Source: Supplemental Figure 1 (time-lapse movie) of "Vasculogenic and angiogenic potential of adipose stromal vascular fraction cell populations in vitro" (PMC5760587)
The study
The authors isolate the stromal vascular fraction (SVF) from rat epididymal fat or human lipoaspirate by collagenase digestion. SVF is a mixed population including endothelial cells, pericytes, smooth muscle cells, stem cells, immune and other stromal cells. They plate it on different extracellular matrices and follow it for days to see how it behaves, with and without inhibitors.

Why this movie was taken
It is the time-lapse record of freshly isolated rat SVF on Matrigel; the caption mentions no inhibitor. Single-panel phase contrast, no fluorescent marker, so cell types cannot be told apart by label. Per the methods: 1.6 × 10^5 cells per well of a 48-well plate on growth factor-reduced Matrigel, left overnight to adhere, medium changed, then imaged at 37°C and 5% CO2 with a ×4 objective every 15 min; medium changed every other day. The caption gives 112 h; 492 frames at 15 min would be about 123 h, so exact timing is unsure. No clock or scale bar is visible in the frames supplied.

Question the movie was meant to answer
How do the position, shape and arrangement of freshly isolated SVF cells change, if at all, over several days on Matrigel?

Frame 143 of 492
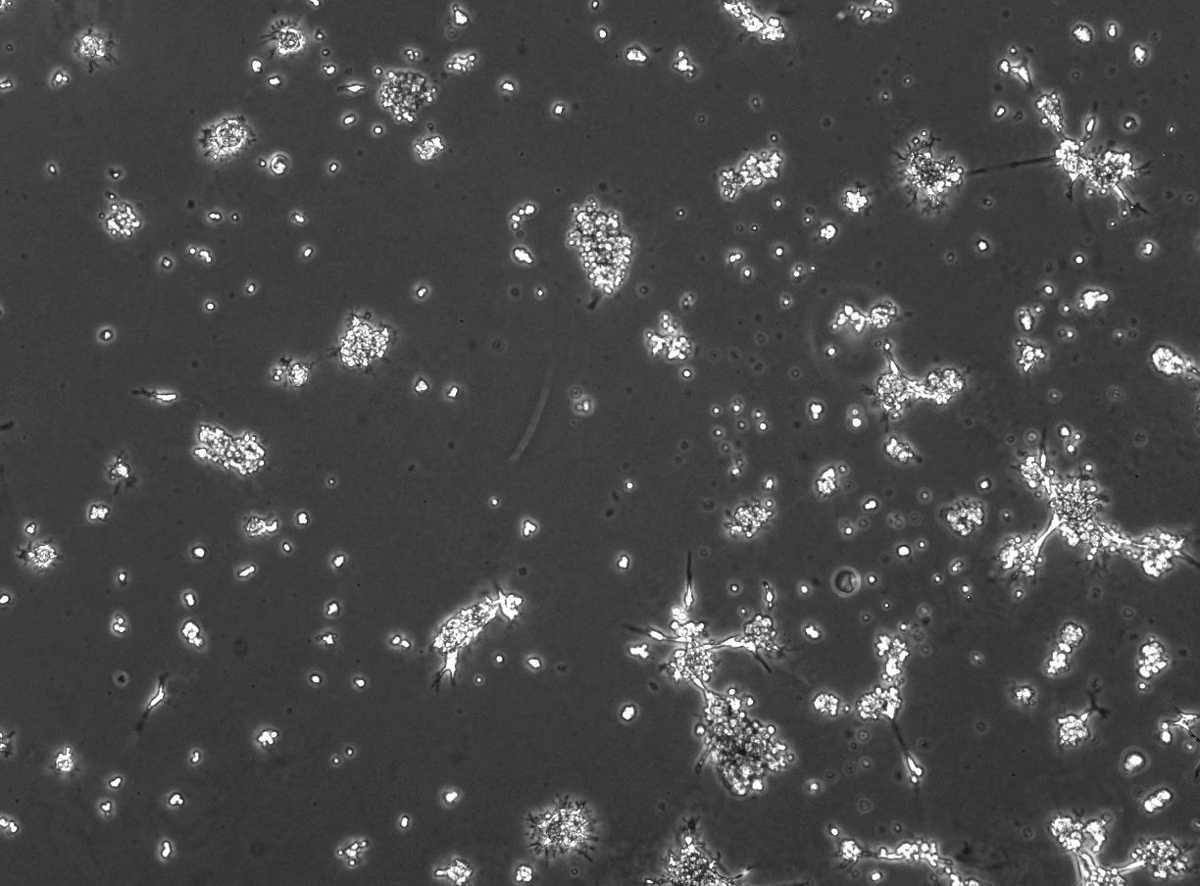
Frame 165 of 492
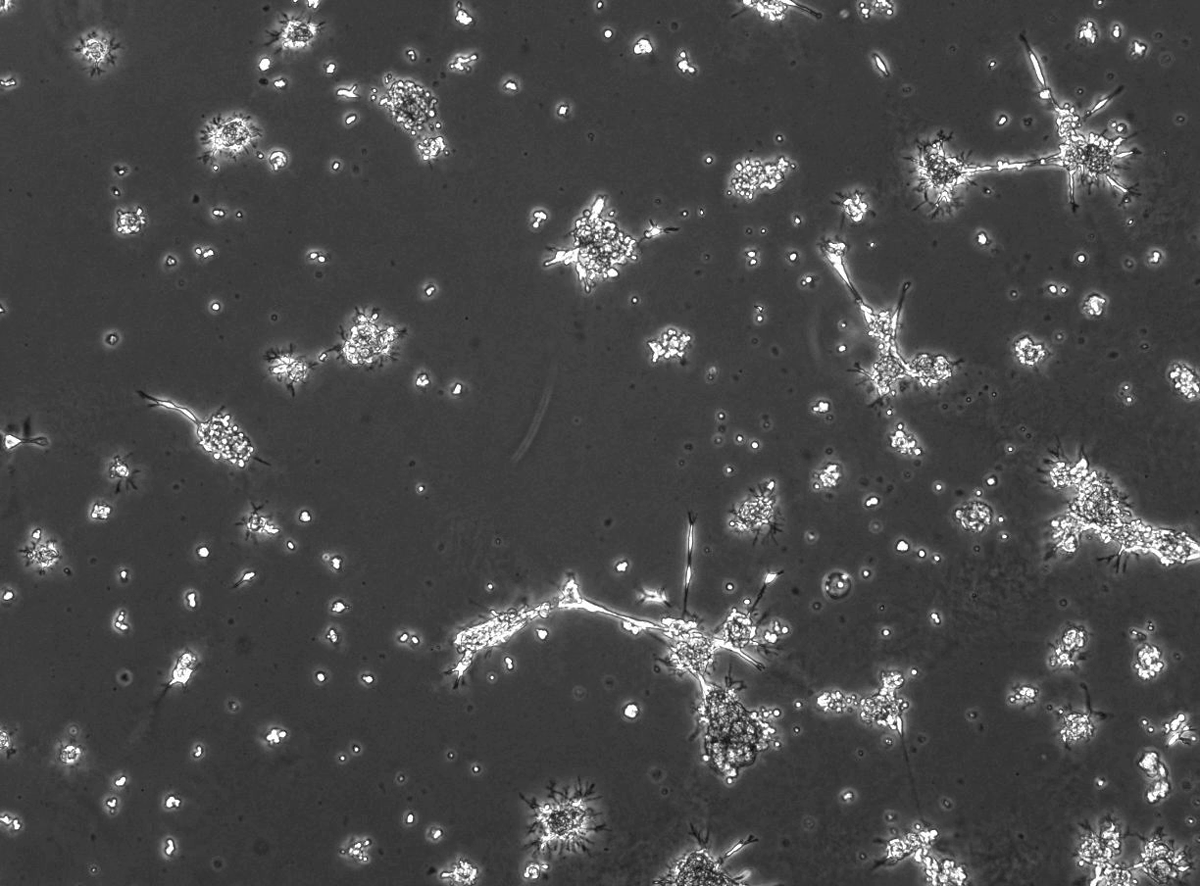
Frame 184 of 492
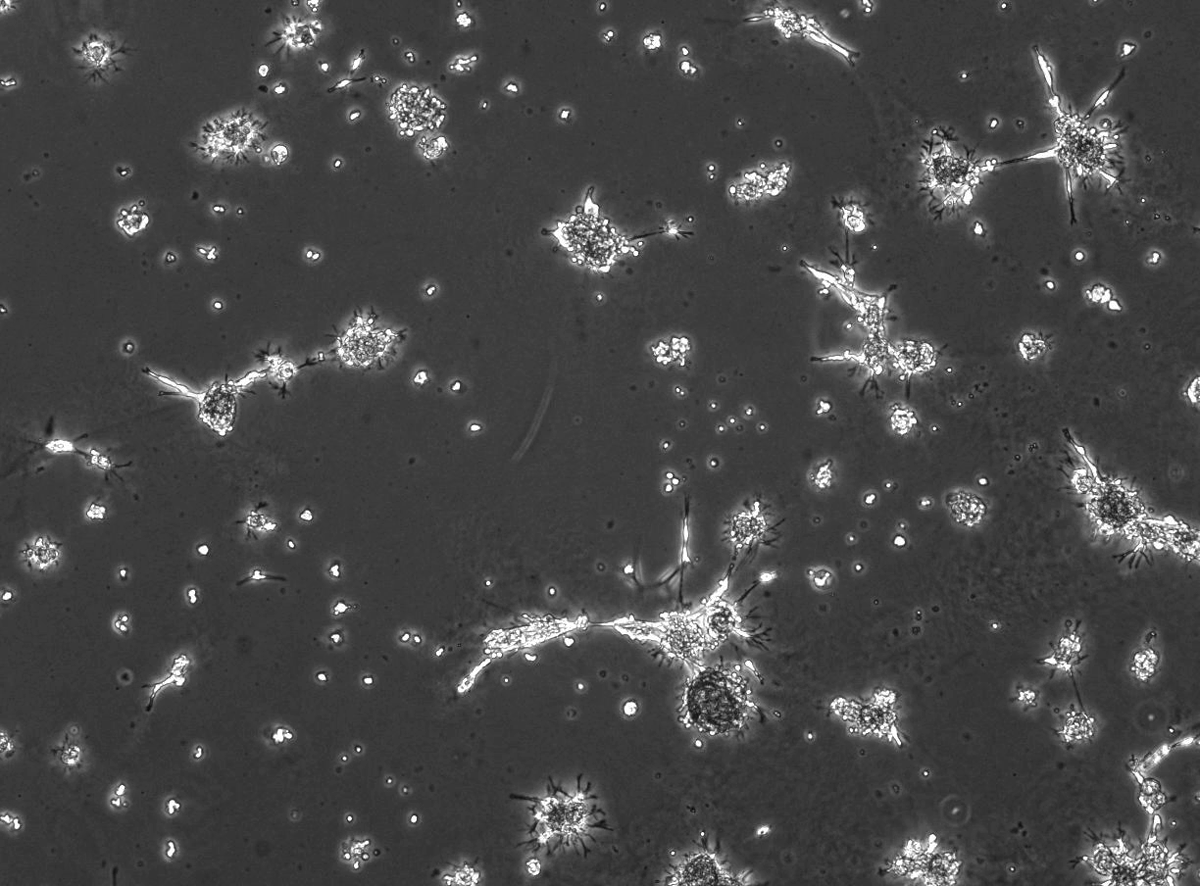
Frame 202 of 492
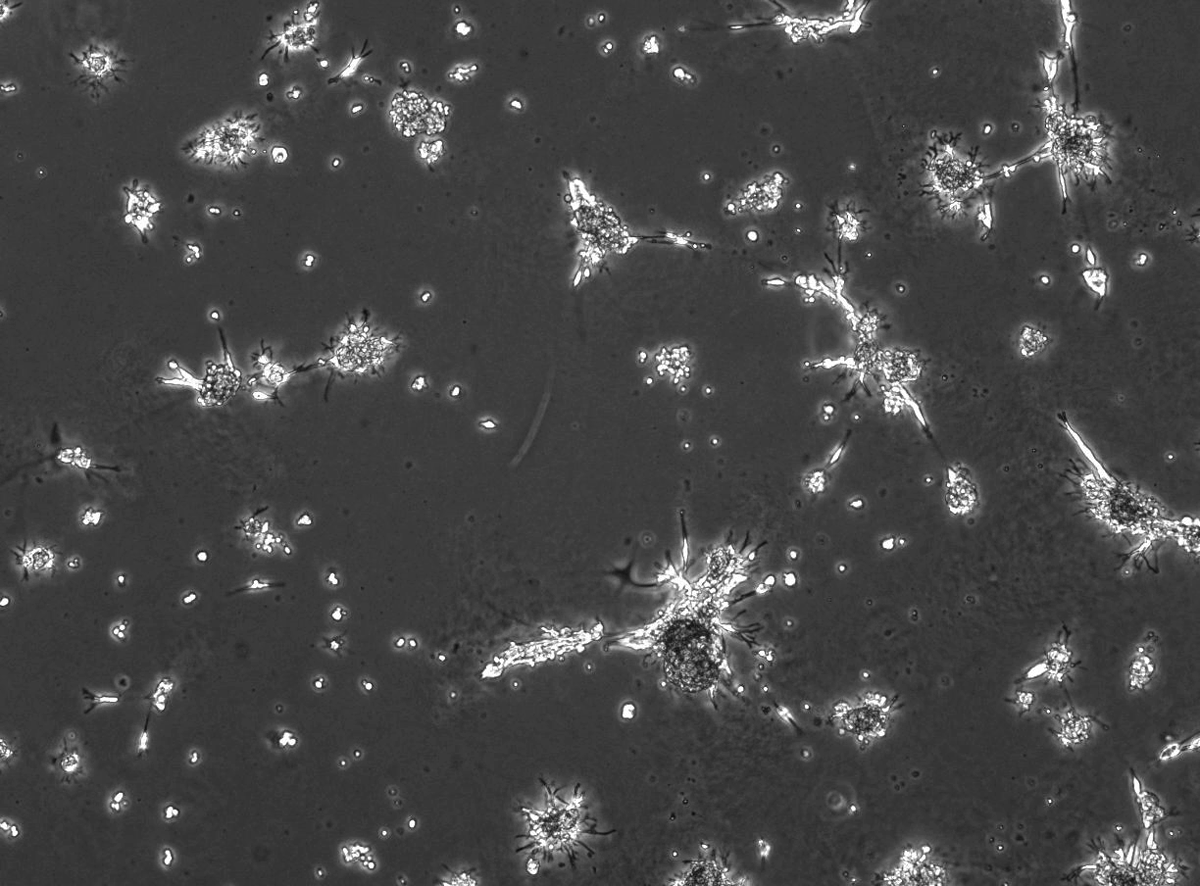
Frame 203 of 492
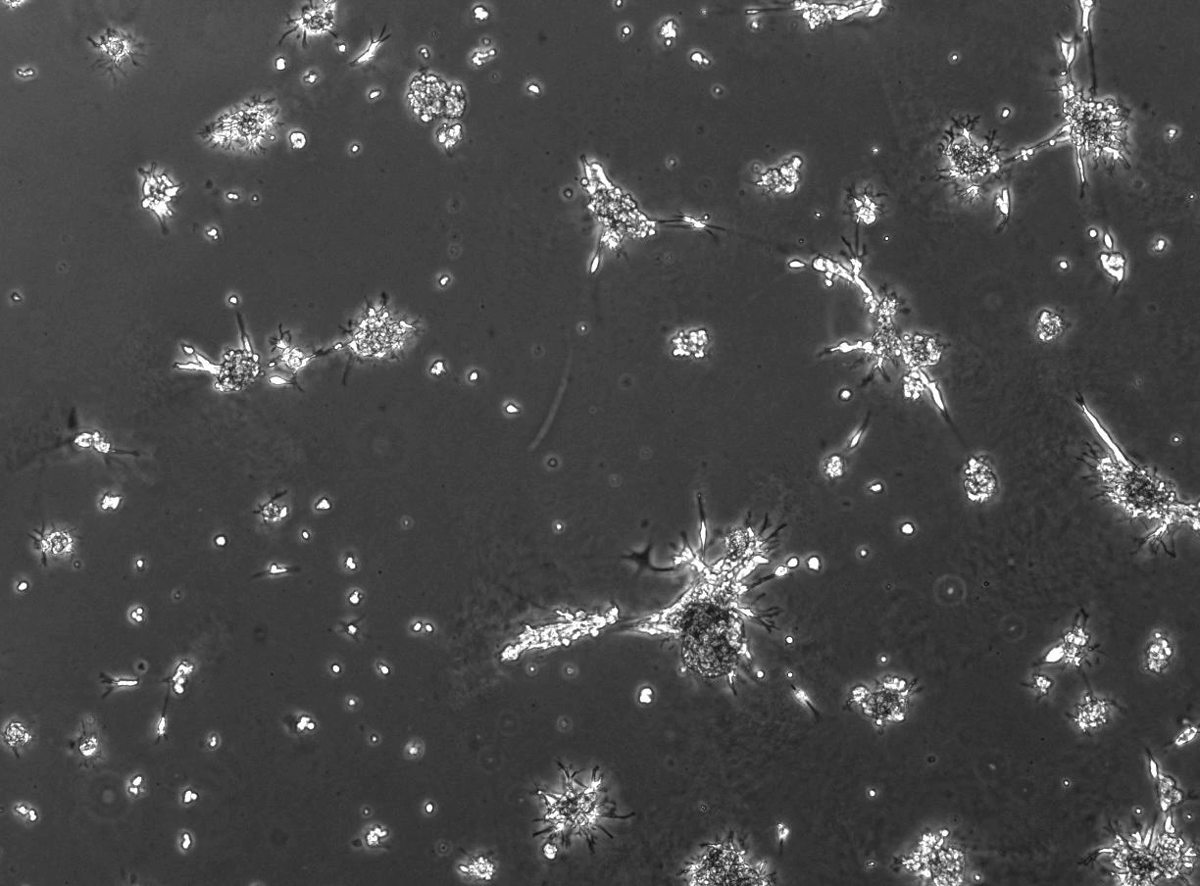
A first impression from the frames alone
The most crowded ground becomes the barest, on gel that turns mottled. Seen: the right side holds the most cells at the start but is largely cleared by about frame 250. It stays one of the last open areas while the originally sparse upper centre fills with mesh. A grainy mottling appears on the gel there from about frame 141, when bridging starts, and is widespread by about frame 225. Inference: dense clumps may have wrinkled, thinned or dragged the gel and cleared the cells, leaving matrix that later migrants avoid. Cell loss and migration out of view are alternatives. High seeding density may therefore work against later coverage.

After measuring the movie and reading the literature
Crowded gel turns grainy; later cells still cross
In one culture of fat-derived cells, the gel on the crowded side turned grainy and its texture shifted as cell clumps merged, but in this one field we found no sign that later cells avoided the grainy gel, though mild avoidance cannot be ruled out.

Contractile cell clumps on soft basement-membrane gel can pull on what they sit on. The first reader saw the crowded side of this culture empty, its gel turn mottled, and the area stay bare, and proposed that clumps damage gel that later cells then avoid. Causes cannot be settled here: there are no beads, cell-free wells, replating or contractility block, and only one field.

The description holds. Cover in the right third nearly halves from frame 2 to 250 while the left is unchanged, partly because a large cluster slides out of view. Fine gel texture there doubles, starting at frames 130-138 against 202 on the left. That regional order argues against focus drift or condensation, and the pattern persists over an hour. The named patch is among the barest windows until about frame 426.

The texture also shifts. Among tracks that agreed forwards and backwards, 35 of 87 right-side patches moved more than 6 px over frames 206-230, against 5 of 85 on the left. Few right-side tracks exist before mottling (6), so the baseline is thin. Whether clusters do the pulling is less clear. Movement toward the upper-right pair is seen in 28 of 33 patches at 206-230 and 12 of 17 at 176-200, but in only 3 of 10 at 140-164 and 21 of 51 at 230-254. A control group lower down moved the same way by less (11 of 12), patches beside the right-edge cluster mostly did not move toward it (3 of 23), and a nearest-cluster test failed. Dragging is a plausible inference; digestion, thinning or residue remain open.

Strong avoidance is not supported. Across 184 colonisation events in 2,430 tile-intervals, prior mottling did not predict arrival (odds ratio 1.01, 95% 0.85-1.21), while neighbouring cover did (1.87). Halving events on mottled gel would have given 0.79. Milder avoidance could be missed, and one rank test leaned that way (p=0.07). Left and right thirds end equally covered and initial density does not predict cover. The patch starts nearly empty and reaches 0.57 by frame 490.

The paper cites this movie for contraction gathering clusters but does not discuss the gel. Its 60 h panel from this field faintly shows the mottling; its 112 h panel, near frame 385, precedes the filling. Lasting Matrigel deformation by network-forming endothelial cells was shown with beads in PMC6327038. What is left is a label-free example in mixed primary cells, with no strong effect on later spreading in this field.

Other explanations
Digestion or thinning of gel, or residue and matrix deposited by clumps (about 30% as main cause of texture). For: same places and times; phase contrast cannot separate them; pull direction is unstable. Against: local displacement beyond tracker error needs some mechanical movement, though both may act.
Condensation, focus drift, floating debris or processing (about 5%). Against: regional onset within the same frames (130 right, 202 left), persistence over 1 h, reversible tracks. Focus or stage jumps occur near frames 2-3 and 203-204 but are brief.
Mottled gel strongly repels migrants (about 10%). Against: 184-event test; mesh visibly crosses the area at frames 450-492. For: the patch is among the barest windows to frame 426, and p=0.07 in one rank test.
High initial density lowers later coverage. Against: rho between 0.11 and -0.06 over frames 330-490.
Cells leaving view or detaching: partly true for the clearing, share unmeasured.

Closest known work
Nearest: PMC6327038 (opened, passages). Endothelial cells forming networks on Matrigel pull and recruit the gel, tracked with embedded beads; the deformation is largely permanent, and crosslinking limits it. Same: gel movement and lasting reorganisation during assembly on Matrigel. What is left as new: label-free mottling of vacated gel in a mixed primary SVF culture, and a test of whether later cells avoid it (none found in the passages read).
PMC10721650 (opened, passages): permanent remodelling of collagen-hyaluronan gels by endothelial outgrowth; different gel.
PMC9915997 (opened, passages): stromal tension wrinkles a reconstructed basement membrane and cells follow the wrinkles; layered collagen model.
PMC5760587 (source, opened): contraction suggested, gel not examined.
Other search hits were seen only as titles and openings.

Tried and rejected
First alignment script returned nothing. The curved scratch was a poor fiducial (correlation down to about 0.2) and that script crashed; displacement is instead relative to the median of patches at x<650, itself not guaranteed still. Nearest-cluster attraction: null or opposite on the right. Hub attraction: supported at 176-230, not at 140-164 or 230-254. Passive riding of the small right cluster: it moved (8.4, -7.1) px (dy, dx) against (2.2, -4.6) for nearby gel, then moved much further with its own processes, so not claimed. An apparent leftward recoil at 254-290 was not established. Agreement between neighbouring vectors was dropped as specific evidence because the left also scores 0.66 and overlapping windows raise it.

